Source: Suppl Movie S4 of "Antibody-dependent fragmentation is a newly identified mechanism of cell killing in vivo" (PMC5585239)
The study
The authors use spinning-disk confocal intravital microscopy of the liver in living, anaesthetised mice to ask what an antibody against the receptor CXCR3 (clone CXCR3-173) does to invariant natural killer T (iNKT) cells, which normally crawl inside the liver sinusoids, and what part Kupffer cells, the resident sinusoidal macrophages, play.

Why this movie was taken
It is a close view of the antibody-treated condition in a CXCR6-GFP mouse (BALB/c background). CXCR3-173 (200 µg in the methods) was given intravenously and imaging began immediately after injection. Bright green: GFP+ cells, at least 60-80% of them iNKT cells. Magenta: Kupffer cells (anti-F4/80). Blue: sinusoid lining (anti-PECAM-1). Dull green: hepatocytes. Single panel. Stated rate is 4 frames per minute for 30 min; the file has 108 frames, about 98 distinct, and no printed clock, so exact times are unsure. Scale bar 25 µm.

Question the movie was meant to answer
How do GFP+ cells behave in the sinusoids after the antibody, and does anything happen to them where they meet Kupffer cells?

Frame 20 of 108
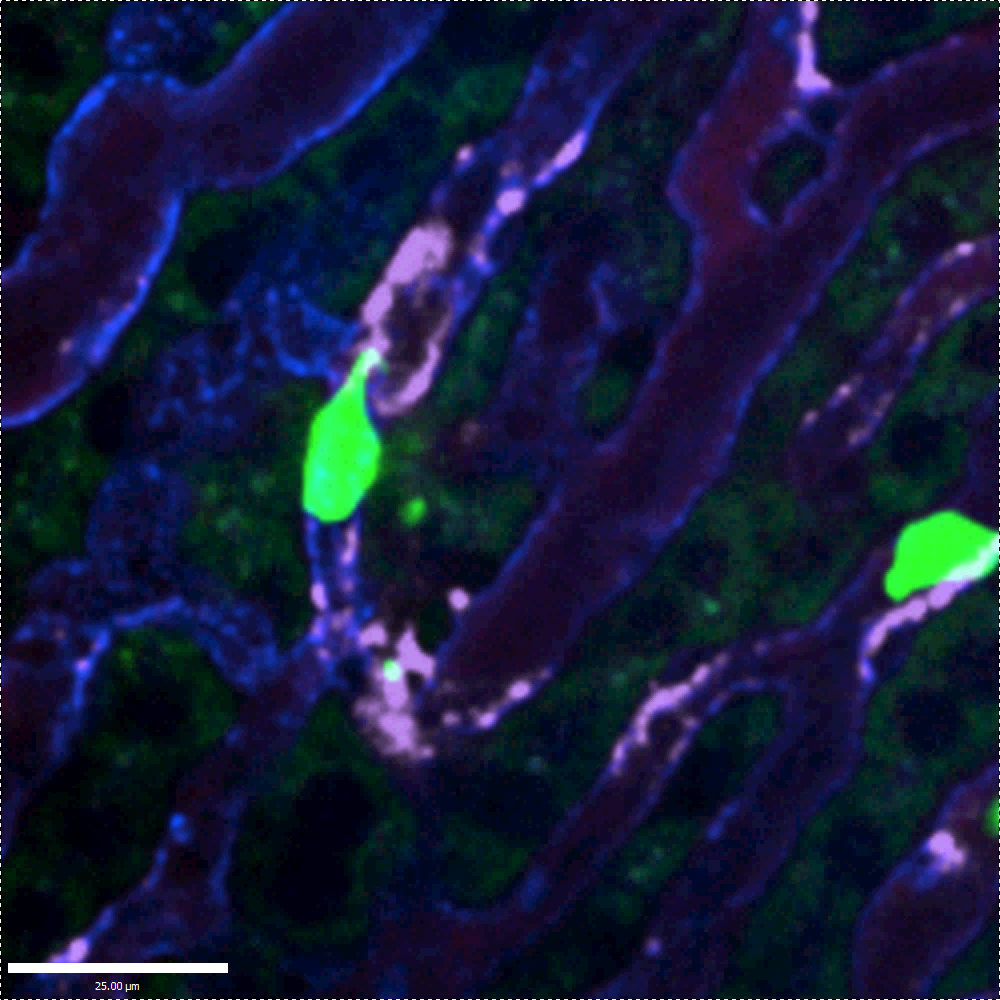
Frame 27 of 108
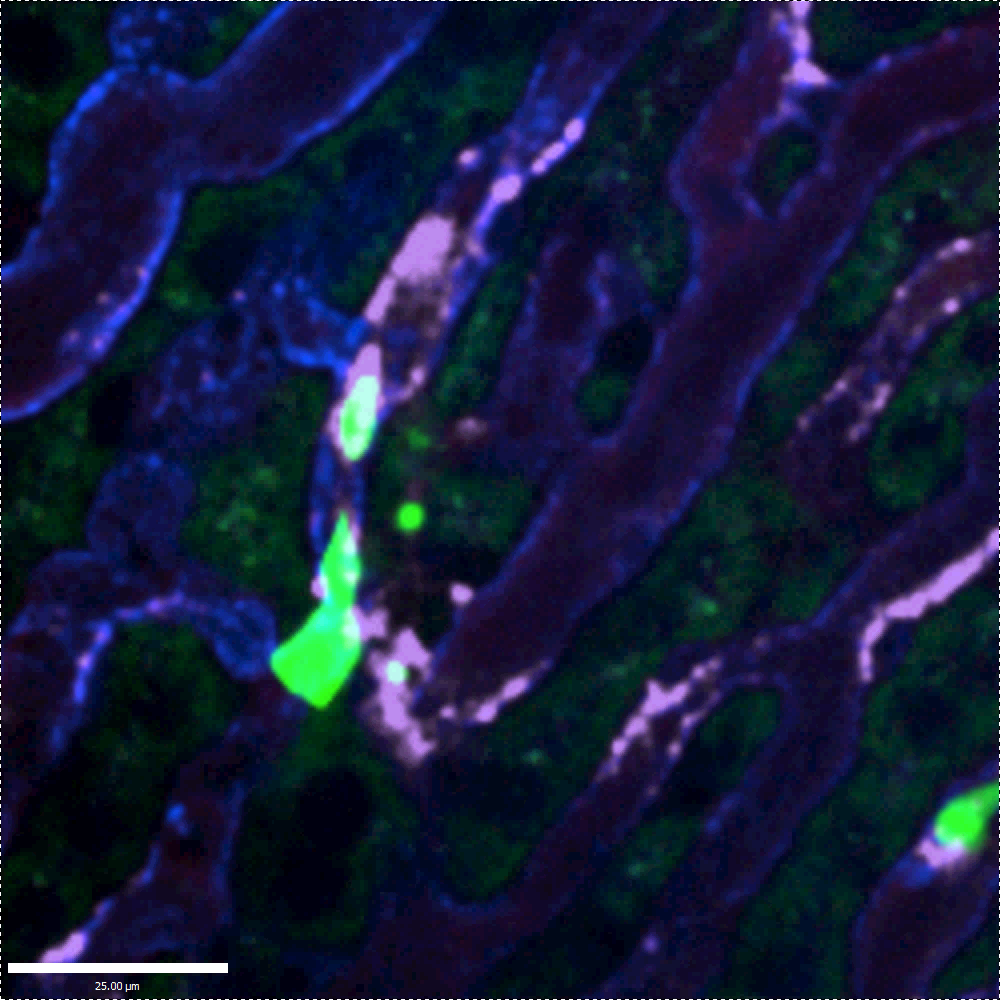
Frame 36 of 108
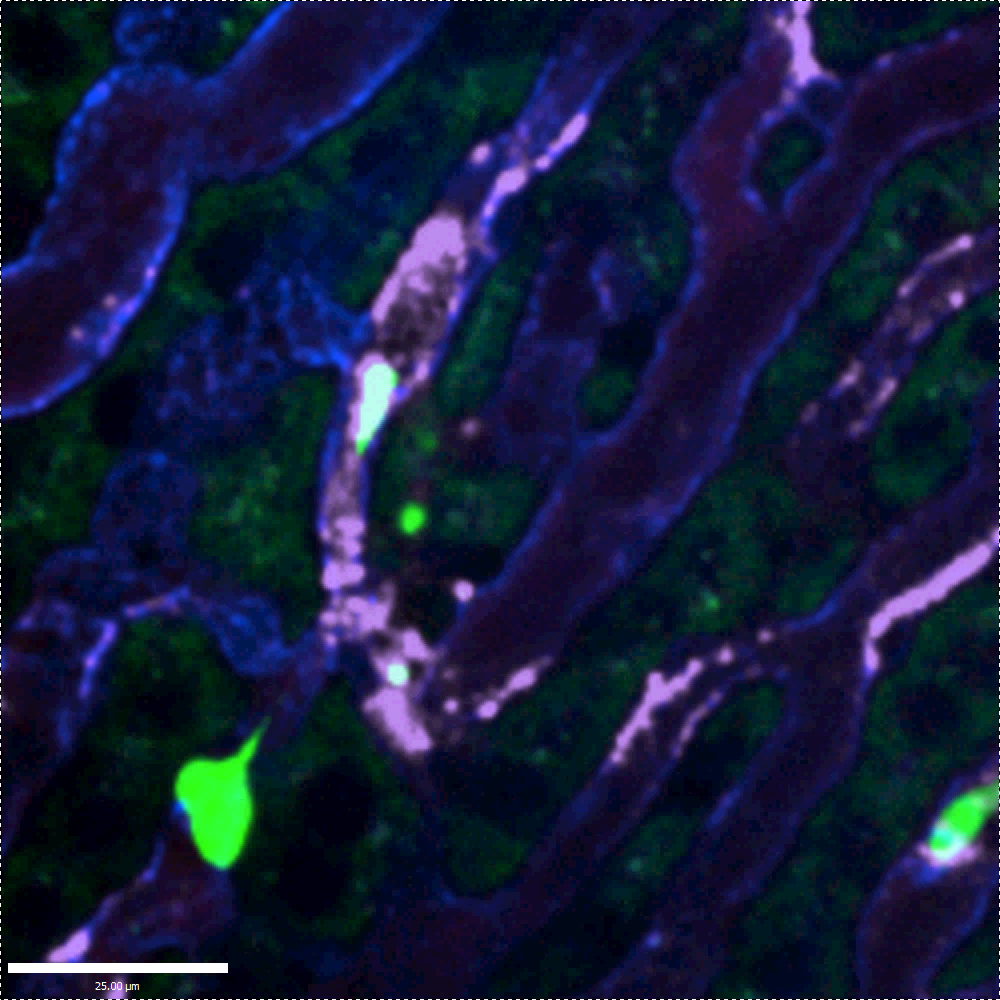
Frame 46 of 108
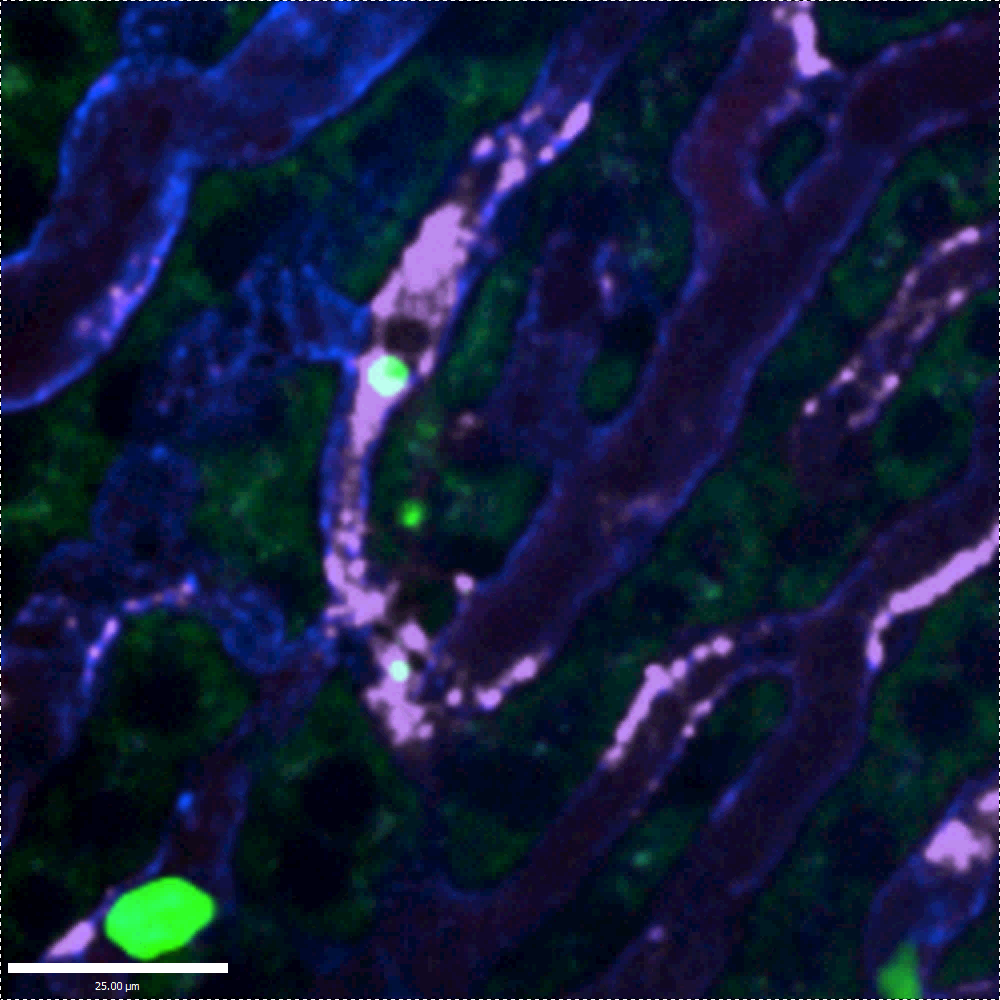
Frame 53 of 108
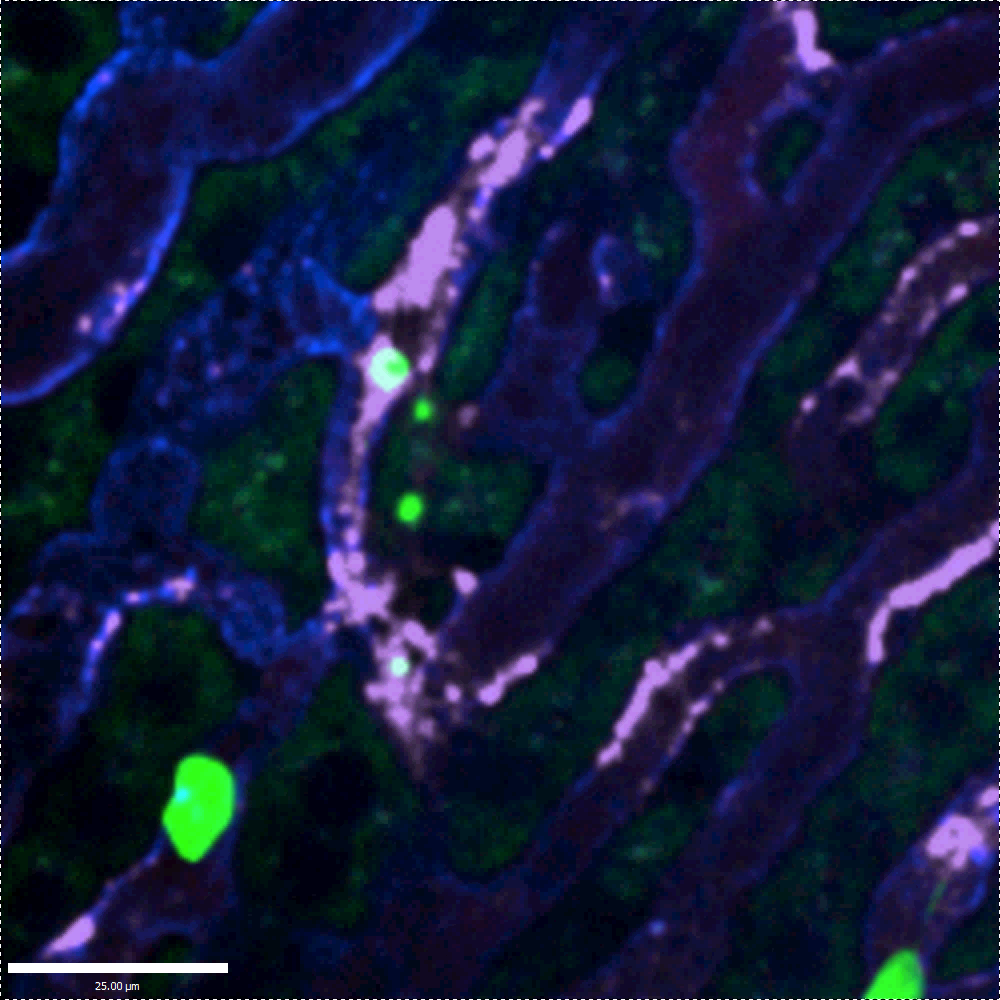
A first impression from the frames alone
A lymphocyte loses its rear to a Kupffer cell, stays fully motile, and later passes the same macrophage intact. Seen: the rear neck stretches and separates by frame 25, leaving a piece roughly 10 µm long on the F4/80+ arm. The cell crawls on, repolarises, returns and slides along the same macrophage in frames 66-79 with no new visible piece. Inference: the first loss may have removed most of the antibody and CXCR3 (antigenic modulation by trogocytosis), or the macrophage's Fc receptors may have been occupied. Either would mean susceptibility depends on contact history. It is one cell, and the second pass may simply have involved a different adhesive face.

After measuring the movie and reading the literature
Stripped lymphocyte later passes same macrophage without loss
One antibody-coated liver lymphocyte that had lost pieces of its rear to a macrophage later crawled back over it without visible loss, but a cell in another movie did the reverse, so there is no sign yet that losing pieces makes a cell resistant.

The tests that would decide this claim could not be run: antibody, CXCR3 and Fc-receptor occupancy are not labelled. The one independent test that could be run came out against it.

What is seen: after the CXCR3 antibody, a crawling GFP+ lymphocyte stretches between its front and a Kupffer cell and parts at frame 24. The piece is about 11 um long, a quarter of the projected area. The cell crawls off, turns, and is tracked without a break back over the same macrophage, overlapping it by up to 72% of its area. No new piece is visible: the old piece stays at 1105-1107 px and cell area does not fall. So the observation holds for 1 of 1 cell, to the limit of visible pieces.

The 'first loss' reading is wrong. The cell was already trailing a beaded tail in frame 1 and left more beads by frame 16, as Fig 2d arrows. Those losses did not prevent the largest one. The order, three loss episodes then three contacts without one, fits gradual antibody loss, but the contacts were defined after viewing.

In S2 the order is reversed. A continuously followed cell passes a Kupffer cell at frames 88-100 leaving nothing, turns, recrosses and leaves a piece at 128-142. That Kupffer cell already held an earlier piece, so carrying one does not block the next. With two cells and two orders, chance at each contact is enough.

I first favoured shape, since CXCR3 lies at the tail of crawling cells (Fig 4f) and this cell returned compact (solidity 0.90-0.98 over the upper Kupffer cell, 0.78 before the break). But the S2 cell was equally compact (0.91-0.97) just before its loss, and low solidity is frequent in isotype and deglycosylated controls that do not fragment. Shape alone does not predict loss. A held rear remains plausible, from the paper's 3D image, but is untested here.

The paper describes recrossing with a second, lethal loss. Its figures count events per field or cell, not by contact number, and Fig 2d ends at 10 min. The intact recrossing is unreported, but about 60% of cells fragment, so an uneventful pass is unsurprising. Escape after antibody removal and temporary macrophage exhaustion are already established ideas for anti-CD20. What remains new is one intact recrossing: a modest, single-cell observation that does not show dependence on contact history.

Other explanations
1. Donor loses antibody/CXCR3 with its tail (reader). For: the S4 cell shows three loss episodes (under way at frame 1; by 16; 24), then three contacts without a piece (25-33, 61-66, 68-79); that order has chance 1/20 if exchangeable, but contacts were defined after viewing and are not independent. CXCR3-173 label is at the tail of crawling cells (Fig 4f). Against: earlier losses did not protect it from its largest loss; S2 has the reverse order; antibody and CXCR3 are unlabelled here. 0.13.
2. Kupffer Fc receptors occupied. For: the macrophage carried the piece at the return. Against: in S2 the Kupffer cell carrying a piece since frames 34-44 took another at 128-142, though small and on another arm. 0.06.
3. Field-wide decline with time. For: S3 late contacts gave no obvious piece. Against: late loss in S2, and beads appearing at frames 41-62 in S7, which also had alphaGalCer. 0.11.
4. Artefact: wrong cell, focus, or undetected small loss. Against: unbroken track, beads still sharp to frame 79. 0.05.

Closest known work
PMC5585239 (opened; source) is nearest: same cell and same losses, repeat losses on recrossing; lacks the intact recrossing. PMC3022012 (passages opened): macrophage trogocytosis of rituximab-coated B cells, antibody concentrated in reversible uropods, less transfer when uropods are blocked; in vitro, submicron pieces. PMC9326535 (passages opened): review of FcgR trogocytosis, escape of antigen-poor cells and temporary macrophage exhaustion; covers both mechanisms the reader proposes, without following single cells across contacts. PMC5048169 (passages opened): Kupffer cells engulf whole anti-CD20 B cells in vivo. PMC11838726 (not opened; search abstract): target tension and trogocytosis. Left as new: one unreported intact recrossing.

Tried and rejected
Not possible here: antibody or CXCR3 per cell before and after contact (not labelled), Fc-receptor occupancy, and loss rate by contact number (only two cells with repeat passes). Ran and came out against: S2 repeat pass (no piece, then loss) and compact shape as a predictor. Rejected 'first loss', cell swap, and a Kupffer cell simply being full as a general rule (S2). S2's final separation happens at the left image edge: the tail leaves with the cell and a bead draws back into view by 139-142, so attribution is by continuity. Automatic bead counts mix tails and relinked spots and are only a coarse guide. A check's shape pools repeat measurements of the same cells, without independence. A scale-bar reading of 499 px was wrong and discarded. Repeated frames in S3 and S4 make times approximate.

